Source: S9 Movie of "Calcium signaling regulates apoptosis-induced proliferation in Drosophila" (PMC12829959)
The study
The authors use ey-Gal4 to co-express the cell death gene hid and the effector caspase inhibitor p35 (ey>hid,p35, "EHP") in larval eye-antennal imaginal discs. This makes "undead" cells, which start the death programme but cannot finish it and signal neighbours to proliferate. The authors ask whether calcium signalling plays a part.

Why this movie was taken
It is one of a set of live recordings comparing genotypes. Here the undead disc also expresses UAS-RyR RNAi, against the ryanodine receptor, a calcium release channel of the endoplasmic reticulum. The third-instar disc was dissected and imaged ex vivo in saline by confocal microscopy, one optical layer, single panel. The signal is the cytosolic calcium sensor GCaMP6s (brighter when calcium rises), shown in false colour, apparently blue for low and green to yellow for higher; no colour key is given. 600 frames at 1 s intervals, 10 min in total; many file frames are repeats. No clock or scale bar.

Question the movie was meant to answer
How does the GCaMP6s signal behave over time, and where in the disc, when RyR is knocked down in undead tissue?

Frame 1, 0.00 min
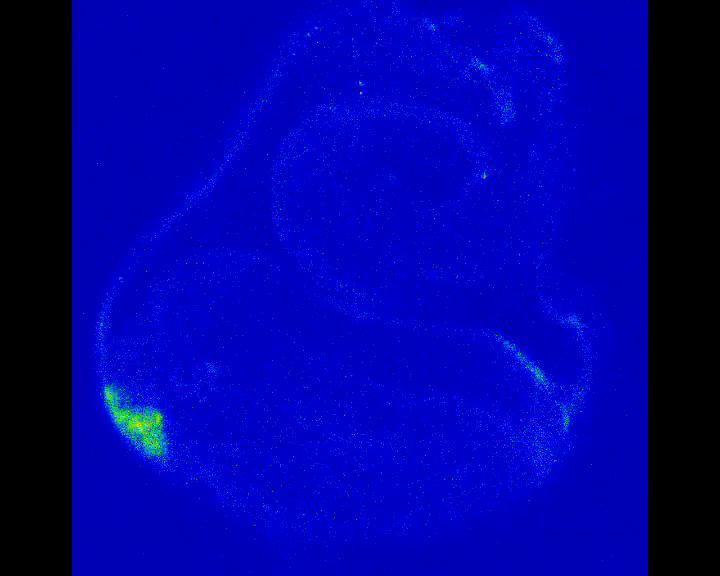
The eye-antennal disc is a folded epithelial sac. The rounded, concentrically folded lobe is probably the antennal part, and the broad lobe joined to it the eye part, though overgrowth can distort these landmarks. In undead cells, Hid removes the brake on the initiator caspase Dronc, while p35 blocks the effector caspases that would complete death. Earlier work showed that Dronc then drives reactive oxygen species, JNK signalling and mitogen release, so the tissue overgrows. Cytosolic calcium is normally kept low by pumps such as SERCA, which loads the ER. Release through IP3 receptors or ryanodine receptors raises it, and in other discs gap junctions can pass the rise between cells. Knocking down RyR tests how much of the undead tissue's calcium activity needs that route.

At the start, most of the epithelium is near baseline, its GCaMP6s signal barely outlining the folds. One compact group of cells at the lateral margin of the presumed eye lobe has much higher signal, strongest in its interior. Weaker signal lines a fold and the opposite margin, and patches near the antennal lobe. The bright group may be caught in a calcium transient, perhaps IP3-receptor driven, or may be persistently high through damage or stronger sensor expression. One frame cannot separate these; whether it fades or spreads will.

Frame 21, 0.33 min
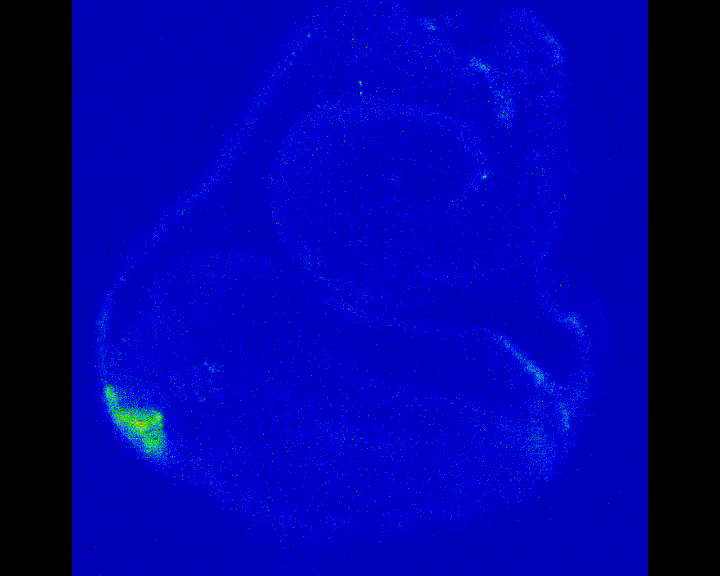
The marginal group of cells keeps a high GCaMP6s signal for these 20 s, and the rest of the disc stays near baseline. The group has the same outline, its strongest interior region stays put, and its sharp inner edge does not advance, so no calcium wave is leaving it on this timescale. Averaged over the group, the signal slips by about 4%, too little and too general to read as calcium clearance when bleaching or a slight settling of the explant could do the same. The weaker fold, opposite margin and patches near the antennal lobe change no more than their flicker.

GCaMP6s normally dims within seconds once calcium is cleared, so a single brief spike is now unlikely. Slower transients remain possible: in wing discs ex vivo, calcium stays mobilised for about 6 min in each wave (PMC4980486). Otherwise, these cells may have sustained release or entry that outpaces SERCA and other pumps, or simply more sensor. The sharp edge could reflect poor gap-junction coupling, or just where expression or the tissue layer changes. So short a quiet stretch in one disc cannot be credited to RyR loss.

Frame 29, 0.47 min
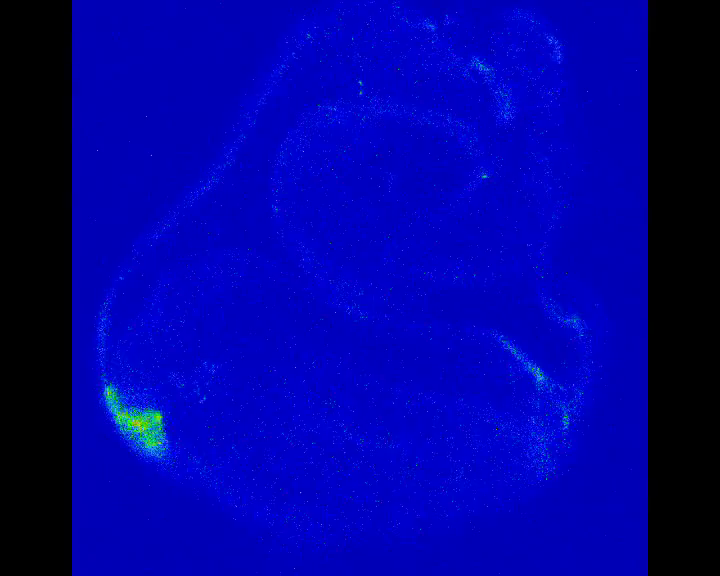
The disc's calcium state has not visibly changed over these 8 s. The marginal group of cells still reports high GCaMP6s signal, now for about 28 s in all, with the same strongest interior region and the same sharp inner border. Small differences in its brightness and grain come and go between neighbouring frames, so they show neither clearance nor a fresh release of calcium. The neighbouring epithelium stays near baseline, including a faint patch of cells just inside the group that neither brightens nor joins it.

The continued plateau adds a little weight to a sustained state, whether from prolonged calcium elevation or locally greater sensor abundance, over a short release event. A slow transient is still possible, since its decline could take longer than this. If calcium is truly high here, it is not measurably recruiting adjacent cells.

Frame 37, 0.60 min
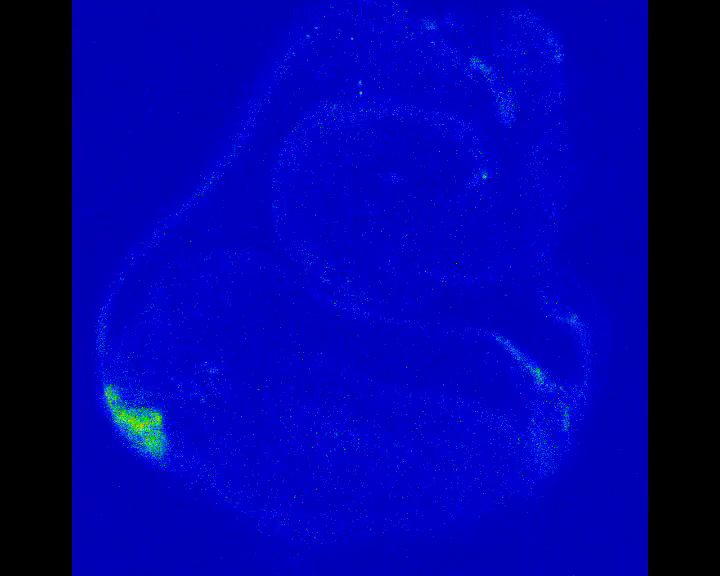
The disc stays in the same calcium state for another 8 s, with no new transient and no spread. The marginal cells have now kept a high GCaMP6s signal for about 36 s, still strongest in the same interior region. Their border with the quiet epithelium has not moved. Their peak signal may be a touch lower than at 0.47 min, but the difference is no larger than the flicker between frames, so it cannot be read as calcium clearance. The faint patch of cells just inside the group, the fold and the opposite margin also keep their low signal.

This steadiness still fits sustained calcium elevation or locally abundant sensor better than a brief release, though the slow decline of a long transient could be hidden in the noise. If calcium is raised, entry or release must roughly balance removal in these cells, and whatever keeps it raised does not visibly depend on recruiting neighbours.

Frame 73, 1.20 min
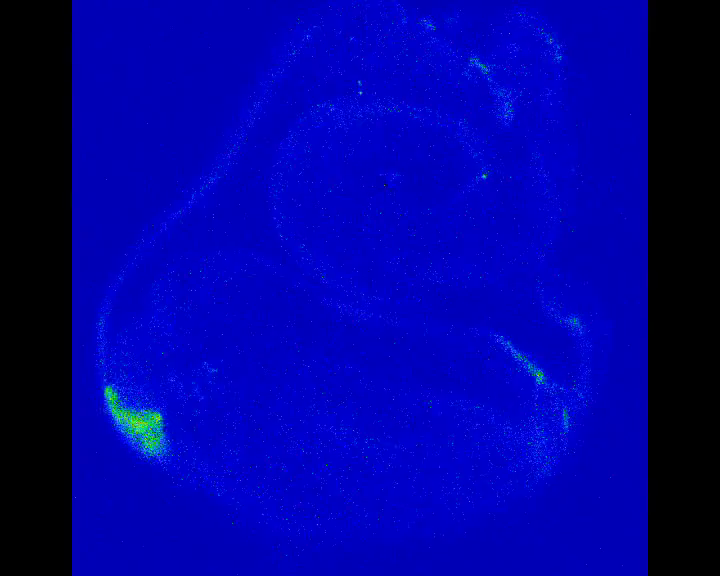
The disc keeps the same calcium pattern through another 36 s, with no new transient and no wave. The marginal cells have now held a high GCaMP6s signal for about 72 s, strongest in the same interior region, and their border with the near-baseline epithelium has not advanced. The group as a whole is about 8% dimmer than at the start. Parts of the disc margin well away from it dim by a similar amount, so bleaching or a slight focus change explains this at least as well as calcium clearance. A small site at the group's inner corner falls further, by about 15%, and could be the tail of a rise that began before the recording. The slight brightening at the inner end of the fold is no more than flicker.

A plateau of over a minute makes a brief release event less likely, but each calcium wave in cultured or mechanically stressed wing discs keeps calcium raised for several minutes (PMC4980486). Damage from dissection therefore remains a plausible cause at this exposed margin, alongside richer sensor expression. If calcium is truly high, its supply is probably continuous. RyR knockdown has not abolished this signal, but that does not show RyR-independent release, because knockdown may be incomplete or absent in these cells.

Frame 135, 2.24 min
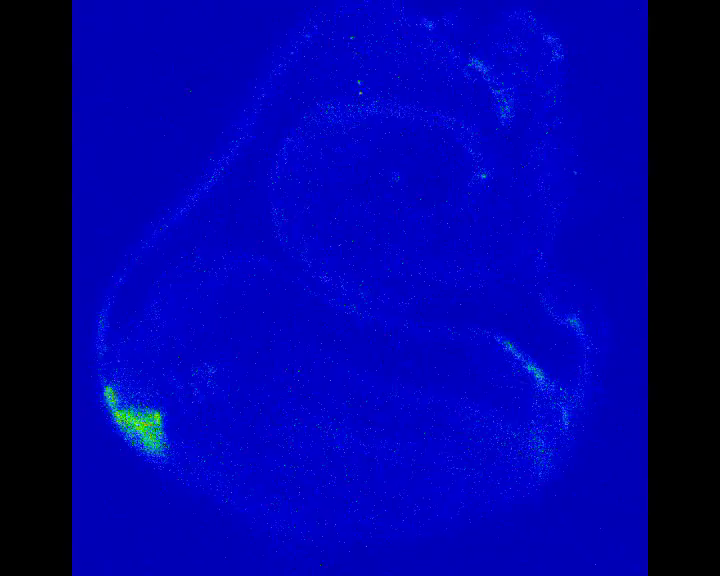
A small site at the inner corner of the bright marginal group, perhaps one cell or a few, goes through a local calcium transient. Its GCaMP6s signal begins to climb near 1.25 min, rises steeply between about 1.37 and 1.45 min, stays high to about 1.9 min with its peak near 1.67 min, and is nearly back to its starting level by 2.1 min. It is above half its height for about 36 s. A much smaller rebound follows near 2.2 min. Adjacent cells and the group's border do not change, so a shift in focus is unlikely and no wave leaves the site. Local bursts of similar length, about 44 s, were seen in wing discs when IP3 receptors were depleted and waves failed (PMC4980486).

Stable sensor abundance cannot explain this rise and fall, although it may still explain the surrounding plateau. The site can raise calcium further and then lower it, so the sensor there was not saturated and removal by SERCA or other pumps probably still works. The source could be IP3 receptors, entry across the plasma membrane or residual RyR. The rest of the disc stays quiet.

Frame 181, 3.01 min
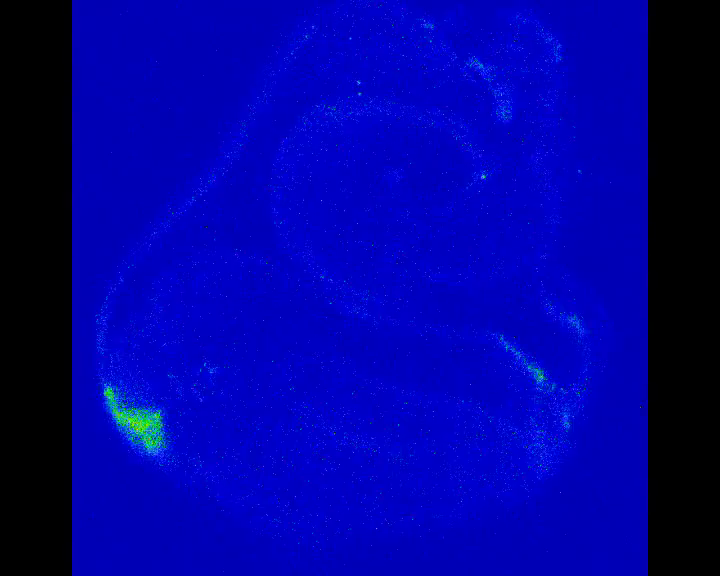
The small site at the inner corner of the marginal group fires once more, weakly. Its GCaMP6s signal lifts between about 2.5 and 2.7 min, for roughly 10 s, and then drops to a level below the one it had before its large rise, where it stays to 3.01 min. With the main peak near 1.67 min and the small rebound near 2.2 min, this makes a short series of shrinking rises about half a minute apart. Such a series could come from stores that only partly refill through SERCA, or from release channels that have not fully recovered, but the movie cannot show either.

The neighbouring cells do not join, and the group's interior stays level throughout, so the rise is local rather than a focus shift. The surrounding marginal cells have now kept a high signal for about 3 min, with no recruitment of the near-baseline epithelium. This far outlasts each local rise, so the plateau probably has a different basis: continuous calcium supply, damage, or more sensor. The fold near the opposite margin varies only within its flicker.

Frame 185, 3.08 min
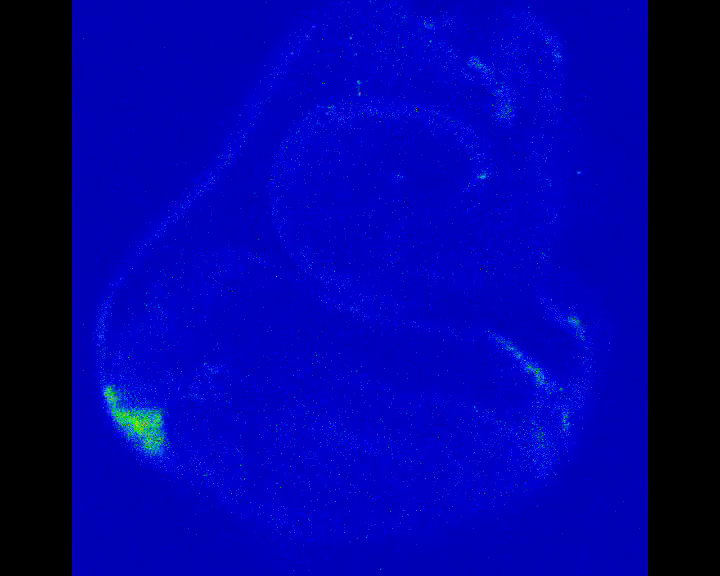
The disc's calcium state does not visibly change over these 4 s. The marginal group of cells keeps its high GCaMP6s signal, strongest in the same interior region, and its border with the near-baseline epithelium stays where it was. The small site at the group's inner corner remains at the low level it reached after its last weak rise, so it has not begun another. The faint patch of cells just inside the group and the fold near the opposite margin vary only within the flicker between frames.

The earlier rises at that site came about half a minute apart, so such a short quiet stretch says little about whether it will fire again. It does show that no fast, disc-wide calcium spike occurred here. The plateau's cause, whether continuous calcium supply, damage or richer sensor expression, remains open.

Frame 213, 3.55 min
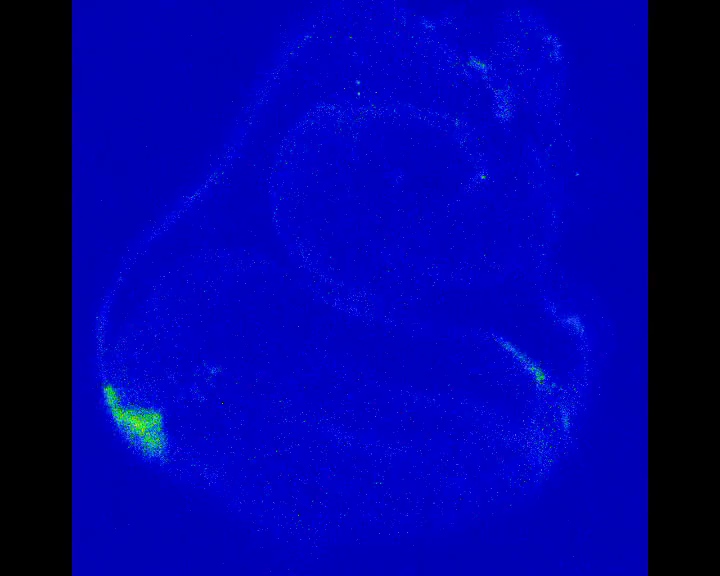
The disc stays in the same calcium state for another 28 s, with no new transient and no wave. The marginal cells have now kept a high GCaMP6s signal for about 3.5 min, strongest in the same interior region, and the adjacent epithelium, including the faint patch just inside the group, remains near baseline. The patches near the antennal lobe and the fold by the opposite margin differ a little between the end frames, but no more than they flicker.

The group's inner corner has now been quiet for about 0.9 min since its last weak rise, twice the half-minute spacing of its earlier series. The series has probably run down, rather than continuing as a regular oscillation. The lasting plateau still fits continuous calcium supply, damage or richer sensor. If the same Gal4 drives both sensor and RNAi, which is not stated, the brightest cells might also have the strongest RyR knockdown.

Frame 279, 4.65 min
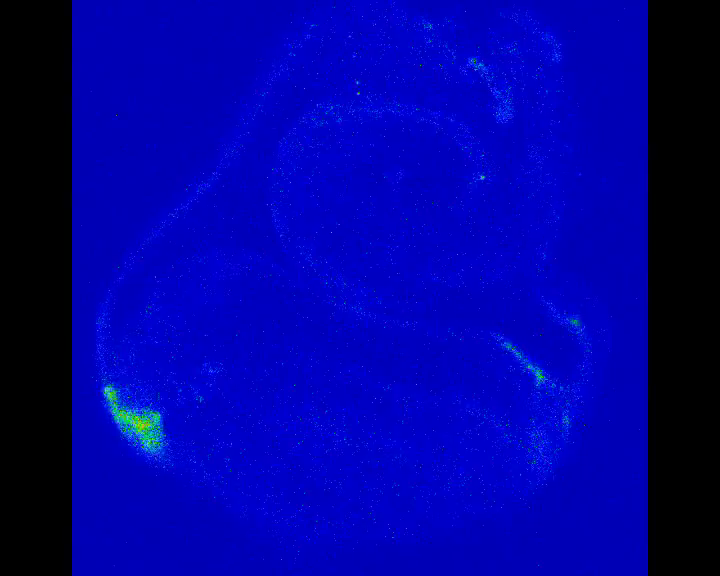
A second site in the marginal group begins a modest local calcium rise. The cells in the inner part of the group away from the narrow tip, next to the strongest interior, lift their GCaMP6s signal from about 4.4 min and hold it raised through 4.65 min. The rise is weaker than the first one at the inner corner, but larger and longer than the changes these cells showed before. The inner corner itself stays quiet, about 2 min after its last weak rise, and no wave enters the epithelium beyond the border. Separate cells in this group can therefore raise calcium at different times. IP3 receptors, membrane entry or residual RyR could supply them.

The rest of the group keeps its plateau, now more than 4.5 min old. It has dimmed by about a tenth since the start, mostly early on and in its lower part, while the strongest interior has been level since about 1 min. Parts of the disc margin away from the group dim too, so this slow loss need not be calcium clearance. The opposite margin, including the site just beyond the fold, shows only flicker.

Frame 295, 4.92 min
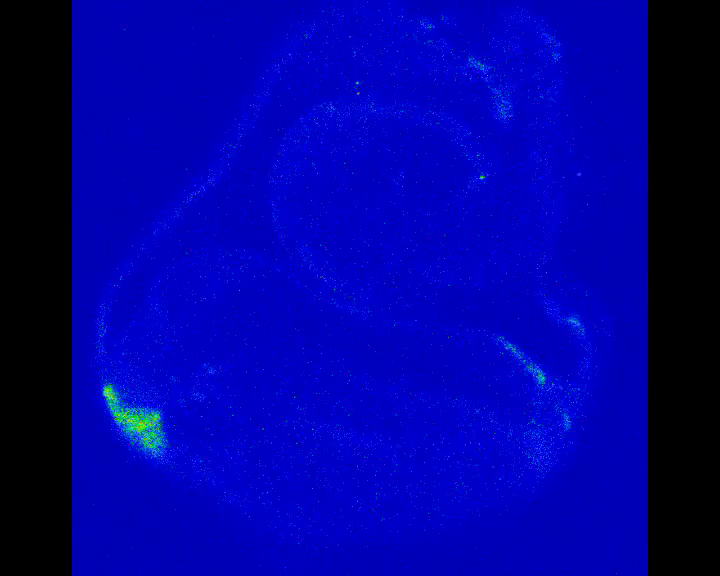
The modest calcium rise in the inner part of the marginal group ends as cells at the narrow outer tip begin one of their own. The first patch keeps its raised GCaMP6s signal to about 4.8 min and is close to its earlier level by 4.92 min, so it was a transient of roughly 25 s. The tip cells climb from about 4.72 min and stand about a third above their earlier level by 4.92 min, while the adjoining epithelium remains near baseline.

The strongest interior region lies between these two sites and does not carry a visible front from one to the other, so their closeness in time does not show that one triggered the other. A messenger passing through gap junctions without a resolvable rise is still possible. A focus shift is unlikely, because one site falls while the other climbs and the rest of the group keeps its plateau. The inner corner stays quiet. The small site on the opposite margin just beyond the fold shows no sustained change.

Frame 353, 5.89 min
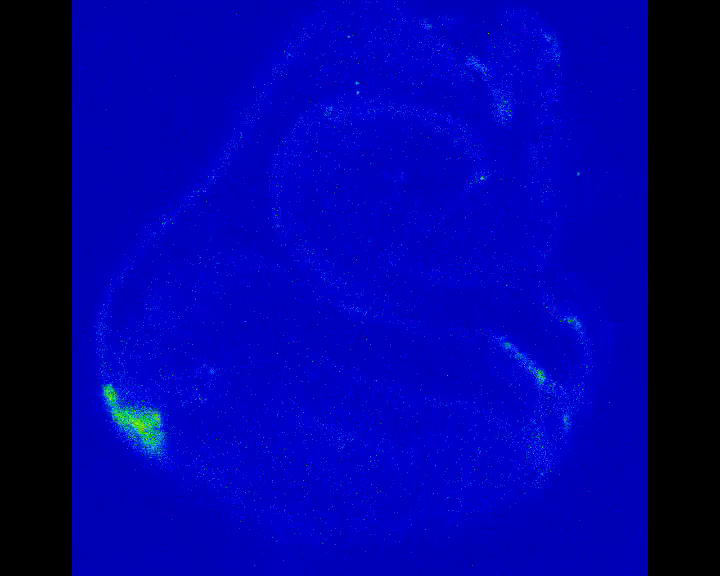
The cells at the narrow outer tip of the marginal group complete a strong local calcium transient. Their GCaMP6s signal climbs in steps, staying moderately raised through about 5.25 min, then surges to a peak at 5.40 to 5.45 min. It has fallen by about half at 5.55 min and is near its earlier level by 5.9 min. The strongest phase lasts about 15 s, on a slower rise of some 35 s. The neck of cells just inside the tip brightens very slightly at the peak, which may be blur or a weak response. The broad part of the group does not follow, and no wave enters the quiet epithelium.

This is the third site in the group to fire, after the inner corner, which stays quiet, and the modest rise deeper in the group. Separate cells probably release or admit calcium and then clear it, with little effective coupling. IP3 receptors, membrane entry or residual RyR could supply it. A stepped climb before a surge would fit small releases that build until calcium opens more channels, but that is a guess. The plateau persists underneath, and the fold and opposite margin show no transient.

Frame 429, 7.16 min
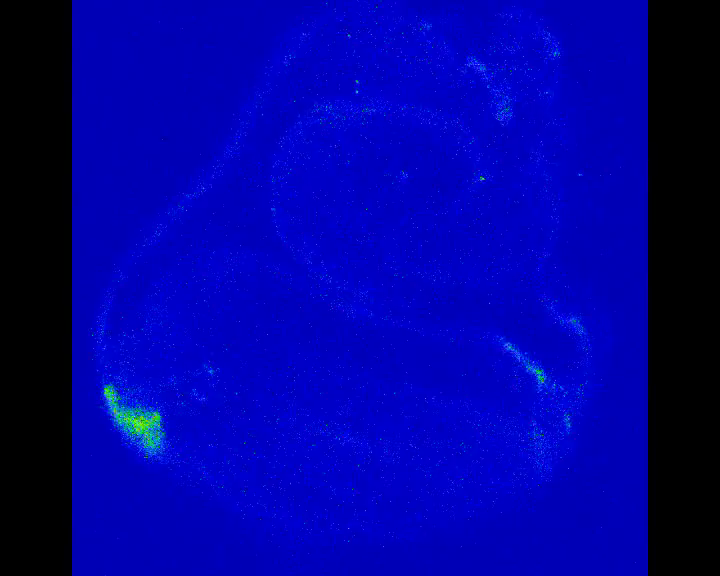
A small site in the near-baseline epithelium, just inside the opposite margin and beyond the inner end of the fold, goes through a brief calcium transient. Its GCaMP6s signal starts up near 6.9 min, more than doubles by 6.97 to 7.03 min, and has fallen most of the way back by 7.16 min, so it stays above half its height for only about 11 s. The site is tiny, probably one cell. The fold and margin beside it do not change, so neither a focus shift nor a wave accounts for it. Quiet cells outside the bright group can therefore still raise and clear calcium, through IP3 receptors, membrane entry or residual RyR. In wing discs, short isolated bursts were read as waves that failed to propagate when release was too weak (PMC4980486); that could apply here but is not shown.

The marginal group stays on its plateau. Its outer tip has not fired again about 1.8 min after its peak, and the inner corner varies within its flicker. Local rises have now come at four sites and at scattered times, which fits rare, independent firing better than a shared pacemaker. The faint patch just inside the group stays near baseline.

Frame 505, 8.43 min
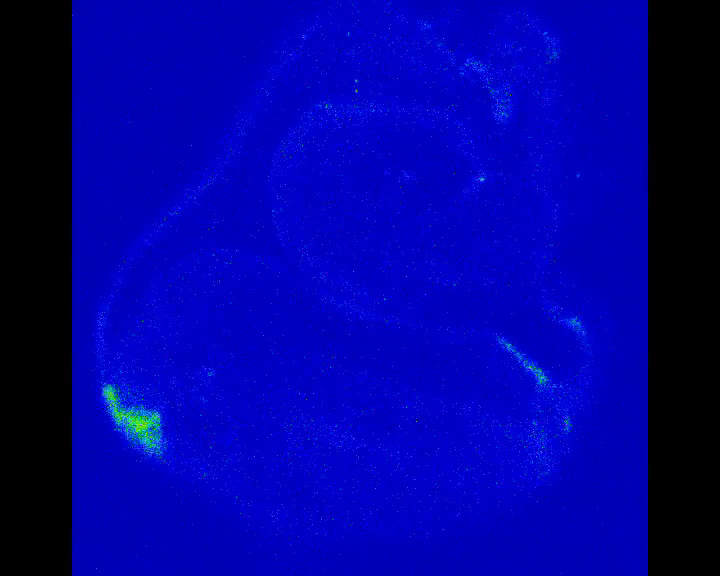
The disc returns to its quiet calcium state, with no new transient and no wave in these 76 s. The small site near the opposite margin has settled by about 7.25 min and does not fire again. The inner corner of the marginal group stays within its flicker, and the narrow outer tip has not fired again about 3 min after its peak. A dim spike in a single cell could still be missed. Small changes along the fold near the opposite margin are not transients.

The marginal cells have now held a high GCaMP6s signal for about 8.4 min. GCaMP6s is a soluble protein that ruptured cells would be expected to lose, so most of these cells probably still have intact membranes. That argues against gross lysis, but not against milder damage, and sustained calcium supply or richer sensor expression remains possible. The neighbouring epithelium stays near baseline, so the plateau is still not visibly recruiting it.

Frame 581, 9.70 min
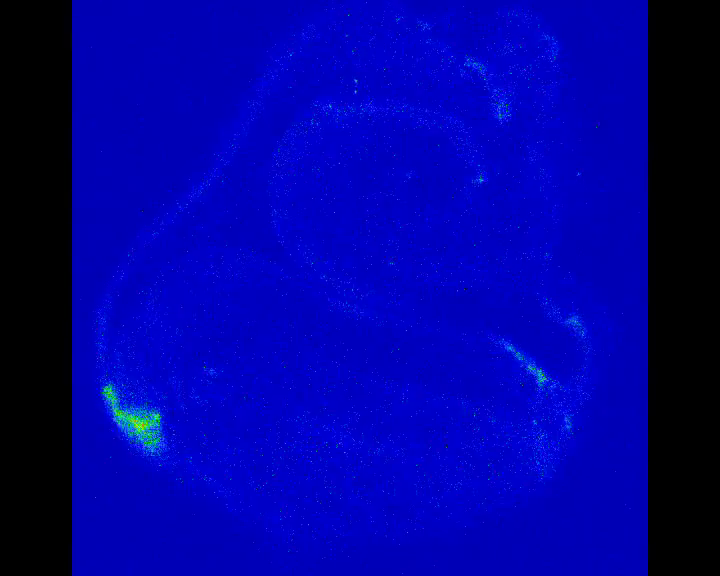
The disc stays quiet for another 76 s, with no clear transient and no wave. The inner corner of the marginal group and the small site near the opposite margin remain at their usual levels, and the outer tip has not fired again more than 4 min after its peak.

The near-baseline epithelium has shown no general upward drift over almost 10 min ex vivo, so its pumps are probably still clearing calcium, and the explant shows no sign of general failure. The marginal plateau has outlasted every local rise many-fold without spreading. Its total signal is about 16% below the start, but its strongest interior has lost only about 6%, and stretches of disc margin far from it have lost as much or more. Bleaching or a slight focus change could therefore account for most of the dimming. Continuous calcium supply, mild damage and richer sensor all still fit the plateau; a drug that empties ER stores, or a calcium-independent reporter, could separate them.

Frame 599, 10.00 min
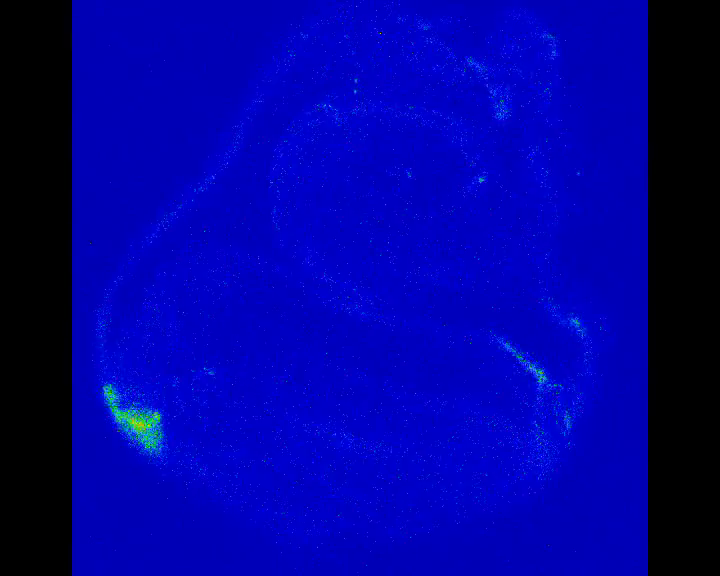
The disc ends the recording in its quiet calcium state, with no established transient in these last 18 s. The inner corner of the marginal group lifts very slightly after 9.85 min, but less than it has wandered during its quiet minutes, so this is not evidence of another firing. The rest of the group keeps its plateau, the outer tip stays quiet, and no wave enters the neighbouring epithelium.

Over the full 10 min, this RyR-RNAi undead disc shows a lasting local plateau and a few brief, uncoordinated rises, three sites in the marginal group and one near the opposite margin. In the sister recordings, undead discs without RNAi or with a mock RNAi have about ten times more bright tissue and many more local rises. A disc with ey-Gal4 alone is about as quiet as this one and also carries a compact bright group at its eye margin. That comparison fits RyR supporting the undead calcium activity, but each genotype is one disc in one layer. The bright group is probably not peculiar to undead cells or to RyR loss.

